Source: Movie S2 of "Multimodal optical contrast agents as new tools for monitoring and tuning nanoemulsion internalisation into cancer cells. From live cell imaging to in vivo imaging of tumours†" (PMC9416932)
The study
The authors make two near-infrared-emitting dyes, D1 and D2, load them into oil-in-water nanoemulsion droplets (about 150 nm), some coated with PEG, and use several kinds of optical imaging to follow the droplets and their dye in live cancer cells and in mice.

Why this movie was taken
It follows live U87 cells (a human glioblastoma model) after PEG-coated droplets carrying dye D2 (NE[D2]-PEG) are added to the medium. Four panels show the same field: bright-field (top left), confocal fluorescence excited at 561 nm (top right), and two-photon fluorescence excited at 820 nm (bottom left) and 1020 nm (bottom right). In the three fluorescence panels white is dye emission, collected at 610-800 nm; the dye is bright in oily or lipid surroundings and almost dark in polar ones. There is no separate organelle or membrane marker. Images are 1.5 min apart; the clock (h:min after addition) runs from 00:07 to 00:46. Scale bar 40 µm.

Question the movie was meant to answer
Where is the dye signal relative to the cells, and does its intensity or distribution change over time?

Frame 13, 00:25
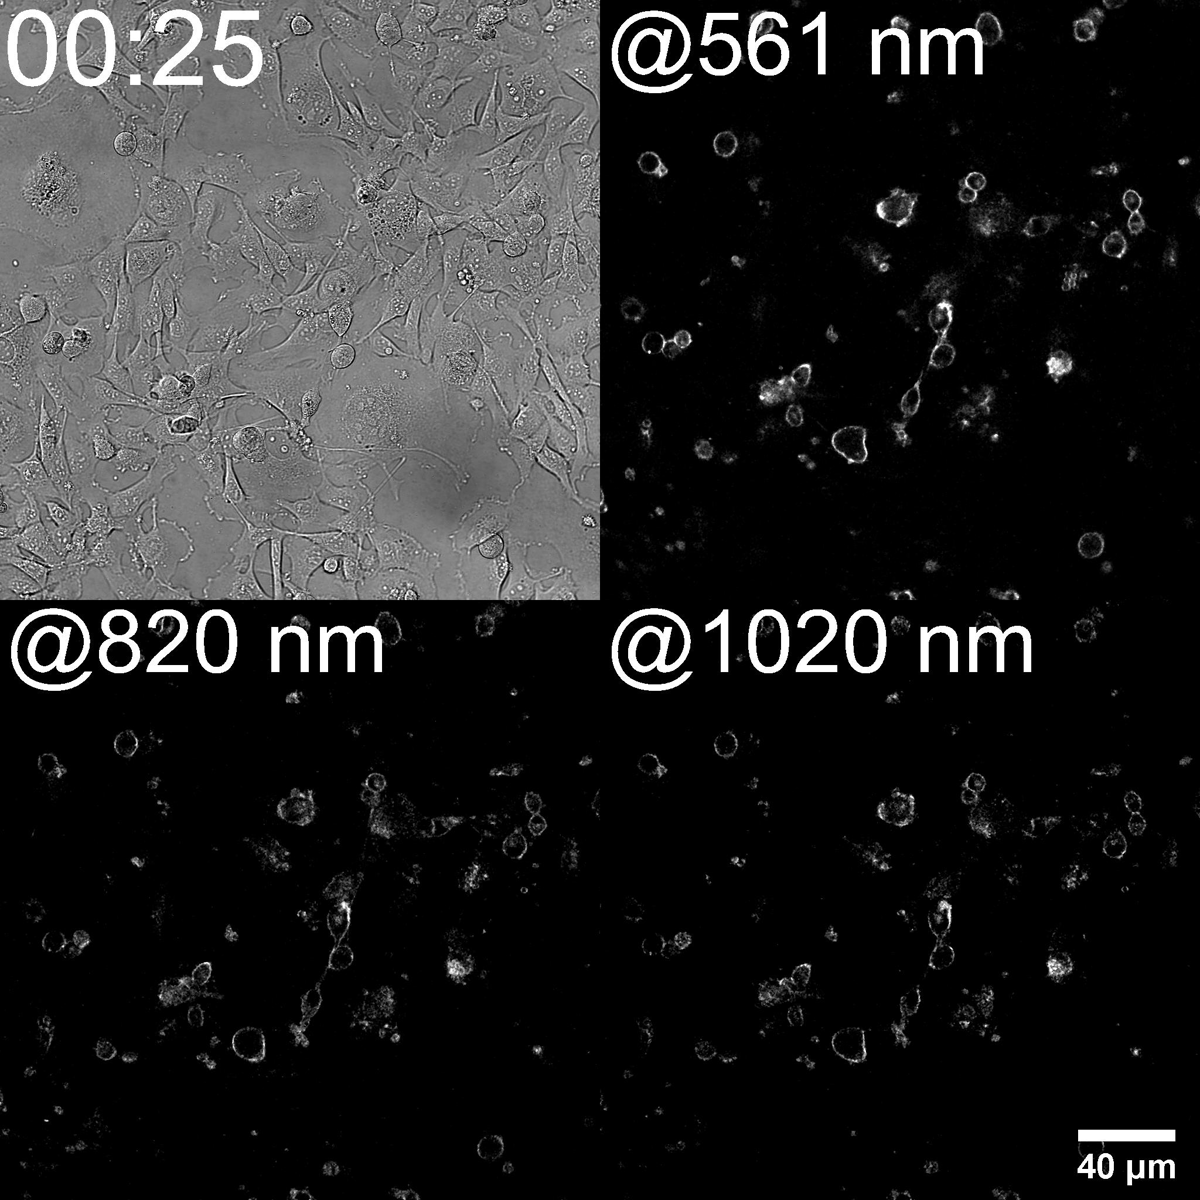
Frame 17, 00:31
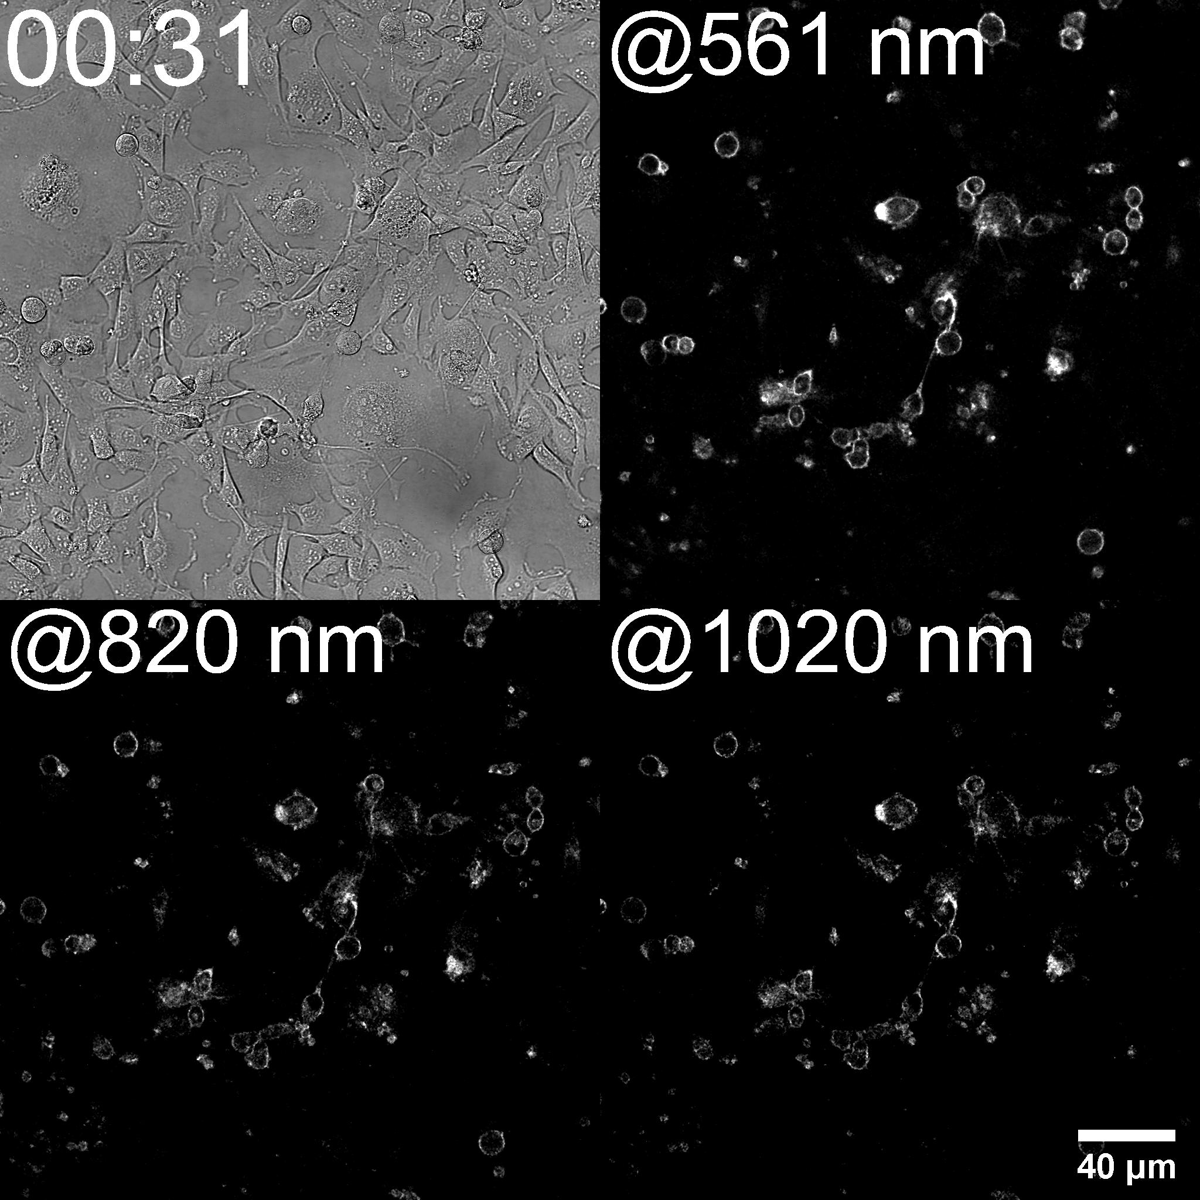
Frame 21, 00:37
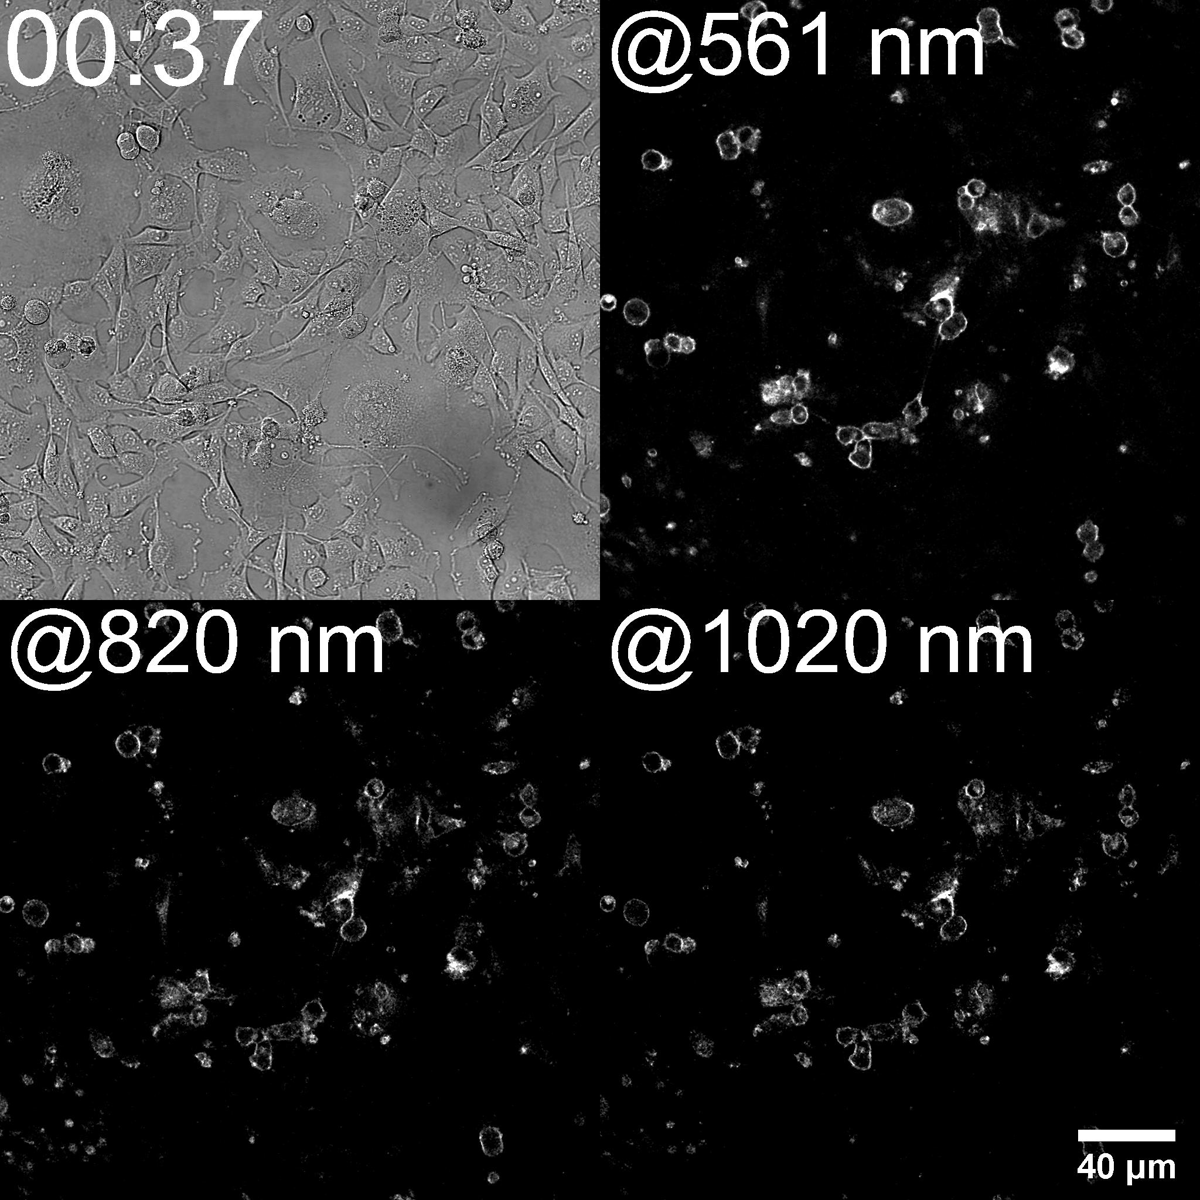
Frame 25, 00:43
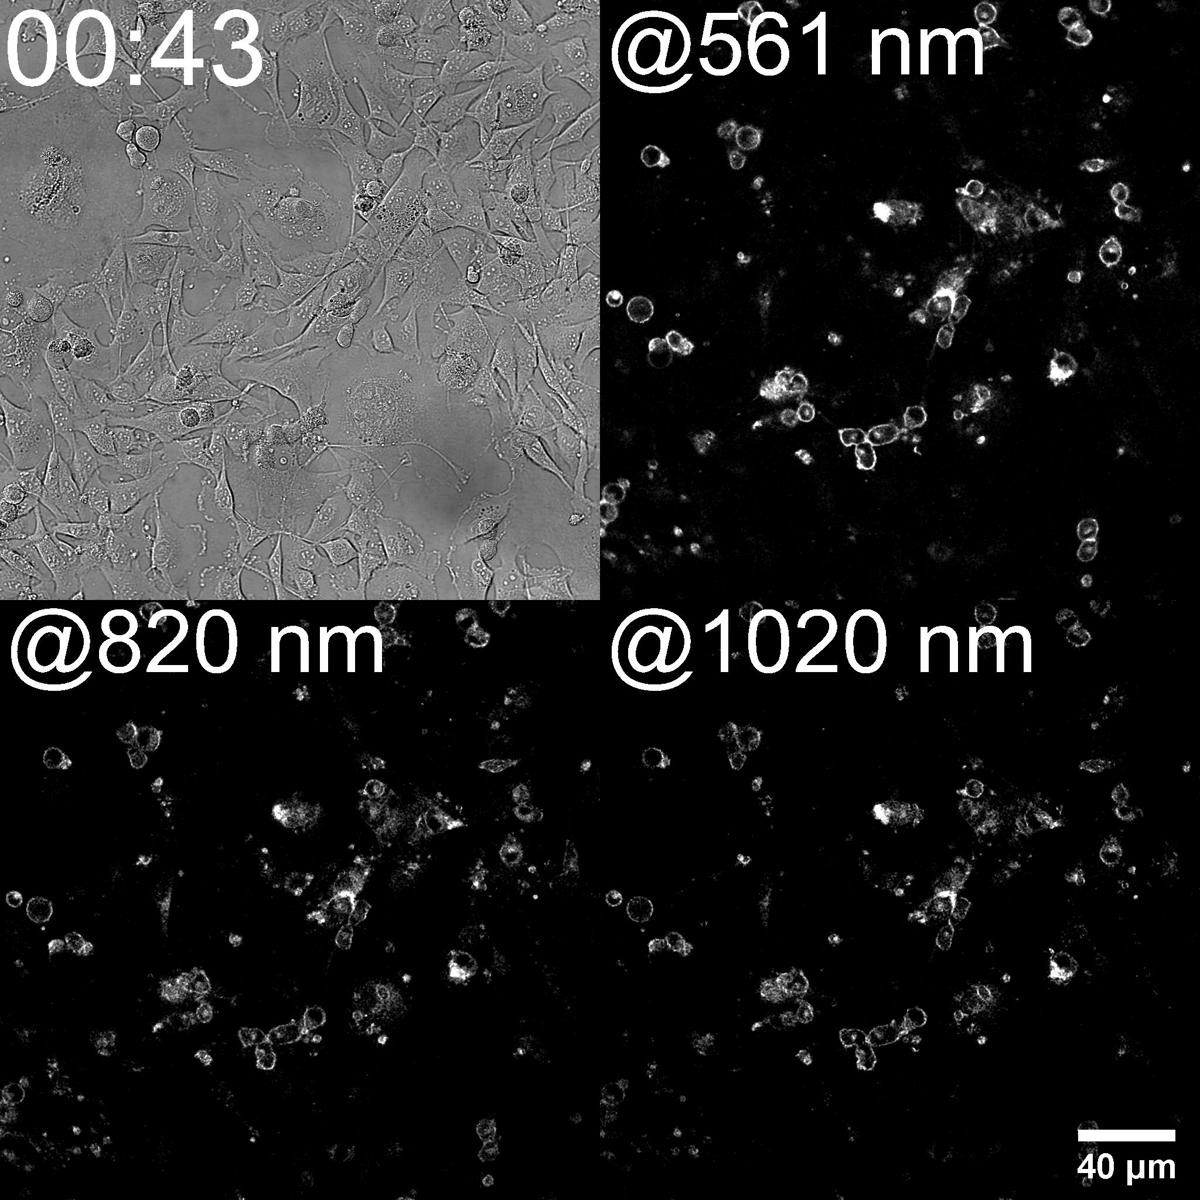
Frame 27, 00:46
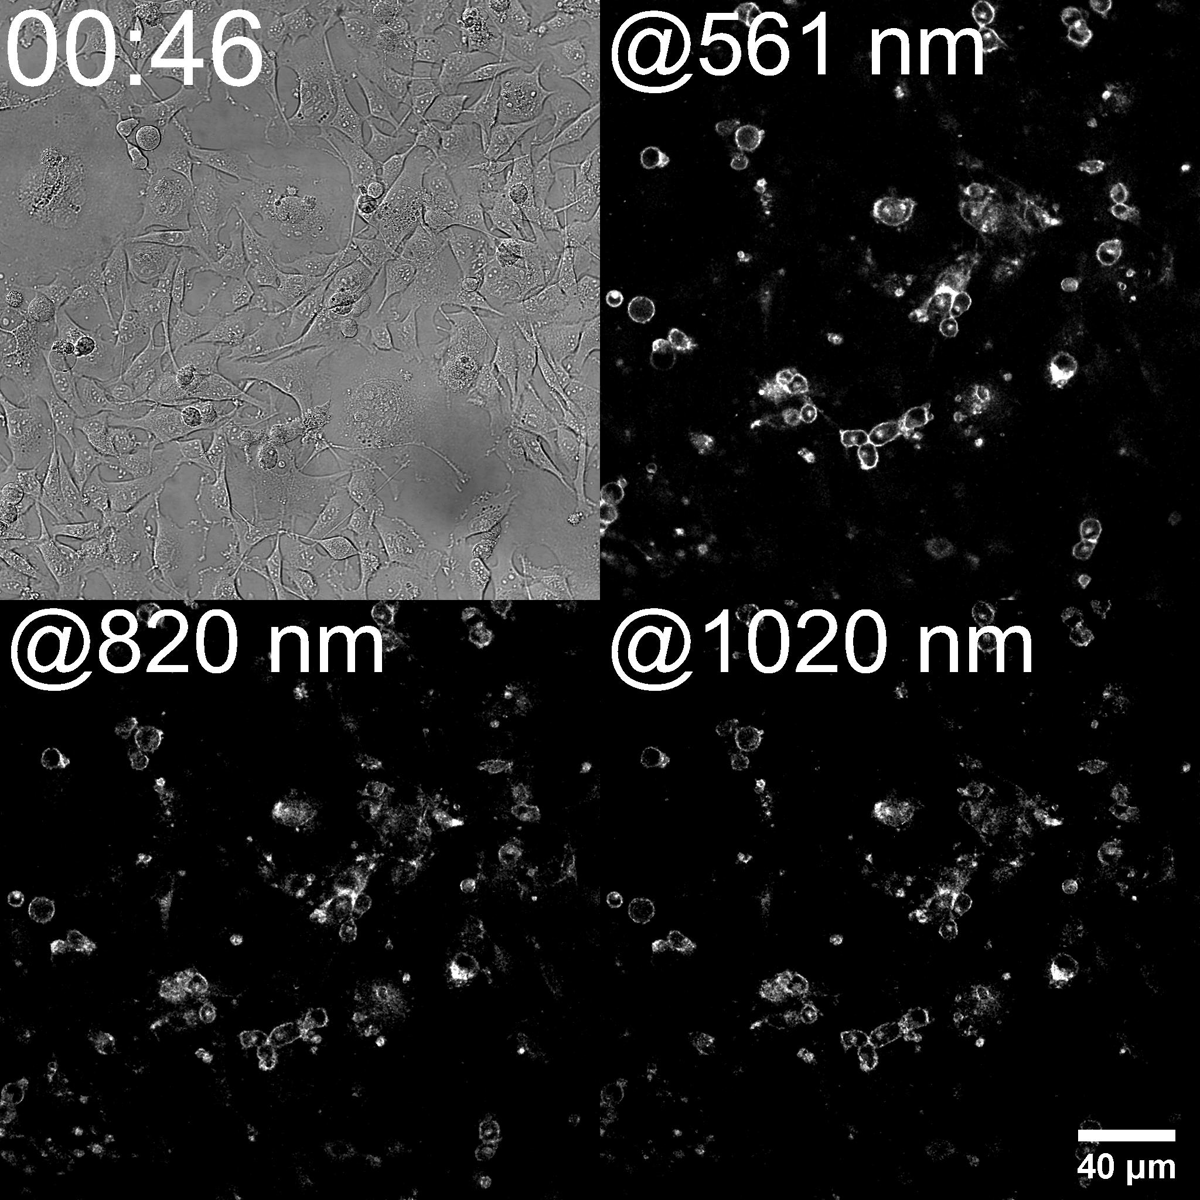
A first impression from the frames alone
One oversized rounded cell splits into three similar, D2-lined bodies, with one arm passing through a beaded stage. Seen: the large circular rim indents by 25 min, furrows by 26 min and forms two lobes plus a beaded row by 28 min; the row becomes one smooth elongated body by 35 min and all three persist to the end. Known: cells with extra centrosomes or genomes can divide in three. Inference: tripolar cytokinesis of a polyploid tumour cell is the best reading. The asymmetric course, two smooth lobes and one blebbing arm, could reflect unequal cortical tension or late furrow placement.

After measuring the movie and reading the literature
One large tumour cell divides in three
One large rounded brain-tumour cell, out of eight divisions examined, pinches into three bodies instead of two; its "beaded" third body is most simply a daughter that first sat above the focal plane.

The first reader's description holds, for one cell. Among eight divisions I examined, five here and three in the other movie, it is the only three-way one. What the movie cannot test comes first: it has no DNA or spindle marker, no depth and ends at 0:46, so chromosome sets, polyploidy and final separation are unproven.

Seen: a large U87 cell, already round when filming starts, keeps a closed dye-lined outline until 0:23, indents at 0:25, furrows at 0:26 and by 0:28 is two smooth lobes and a beaded row. The row becomes one smooth body by about 0:35-0:38, and three bodies meeting at a Y junction persist to the end. Drift is small and channels agree.

The best reading is that this cell divided in three. Two lobes alone hold 0.44-0.66 of the mother's volume, whereas the daughters of one ordinary division hold 0.82-0.90; adding the third body gives 0.78-1.24, depending on how edges are traced. Each body gains one internal spot, like daughters elsewhere in the movie. The main caution is that a neighbour can fake a trio: at the upper left, a two-way division plus a cell that rounds up within one frame does so. Here the extra body emerges inside the mother's outline and the visible neighbours on the right stay separate.

The special course of one arm is weaker. In bright-field a dark sphere appears over the mother at 0:26, when the third body is missing from fluorescence, and ends inside that body. A dividing neighbour has one daughter that goes dark and faint in the same way before returning smooth, though only one of four two-way divisions here does so. The simplest account is a daughter above the section with only its blebbing lower edge in view. Unequal tension or a late furrow is not needed, but not disproved.

The passages I retrieved from the paper do not discuss division, yet Fig. 9 prints this field's three-body end state uncommented. It labels the field NE[D1]-PEG, and Fig. 8 gives the other field to NE[D2]-PEG, contradicting the movie clocks, so the dye's identity is uncertain. Figs S6 and S7 add nothing on this event.

Spontaneous three-way division is well described; the nearest paper opened reports it at 1-2% in MCF10A cells, and a 2015 glioblastoma paper reports it by title but could not be opened. This is a clear, ordinary single example.

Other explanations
1. Two-way division plus a neighbour as the third body, 10%. A real mimic exists in this movie: at the upper left a two-way division plus a neighbour that rounds up within one frame looks like a trio (frames 20-27); the upper-right trio is likewise one existing cell plus a two-way division. Against here: the sphere emerges inside the mother's own outline, the visible right-hand ring and cluster remain separate to frame 27, and two lobes are too small.
2. Four bodies (sphere a fourth daughter or floating cell), 4%: no z-stack, but sphere and arm end as one outline with one spot.
3. Apoptotic fragmentation, under 1%: bodies become smoother and stay three.
4. Drift, splice or display artefact, under 1%: channels agree, drift small.
Later refusion cannot be tested.

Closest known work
Nearest opened: PMC13325660: unprovoked multipolar mitosis in MCF10A, about 1-2% of divisions, tripolar most common, 99.4% daughter survival. Same: spontaneous three-way division. Differs: breast cells, nuclear dye, many events.
Nearest by title, not opened: Telentschak et al. 2015, Oncology Reports, 'Cytokinesis failure and successful multipolar mitoses drive aneuploidy in glioblastoma cells', seen only as a citation in PMC13325660; not found by search, cell lines unchecked.
PMC2289843 (opened): H2B time-lapse and FISH of multipolar mitoses, mostly tripolar or tetrapolar; not glioma.
PMC6721694 (opened): heat-induced multipolar divisions, including from polyploid cells.
PMC3382600 (opened): three- and five-daughter divisions under confinement.
PMC4085484 (opened): multipolar or monopolar spindles and polyploidy in glioma cultures.
Left as new: nothing in kind; only one more example, outlined by a nanoemulsion dye.

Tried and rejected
Hole-filling segmentation failed on faint rims. Radial tracing with hand-set centres overstated the precision: jitter moved the three-body total from 1.09-1.24 to 0.78-0.93. Tracing of the (795,430) neighbour was unstable (390-590 px2), so only one two-way division serves as size control. Darkest-point tracking of the sphere works only in frames 13-14 and 16-21. A possible second three-way division at the upper left was rejected: bright-field shows two plates and two daughters at frames 21-22 plus a neighbour rounding up. A blebbing division in the other movie ends as two main lobes.

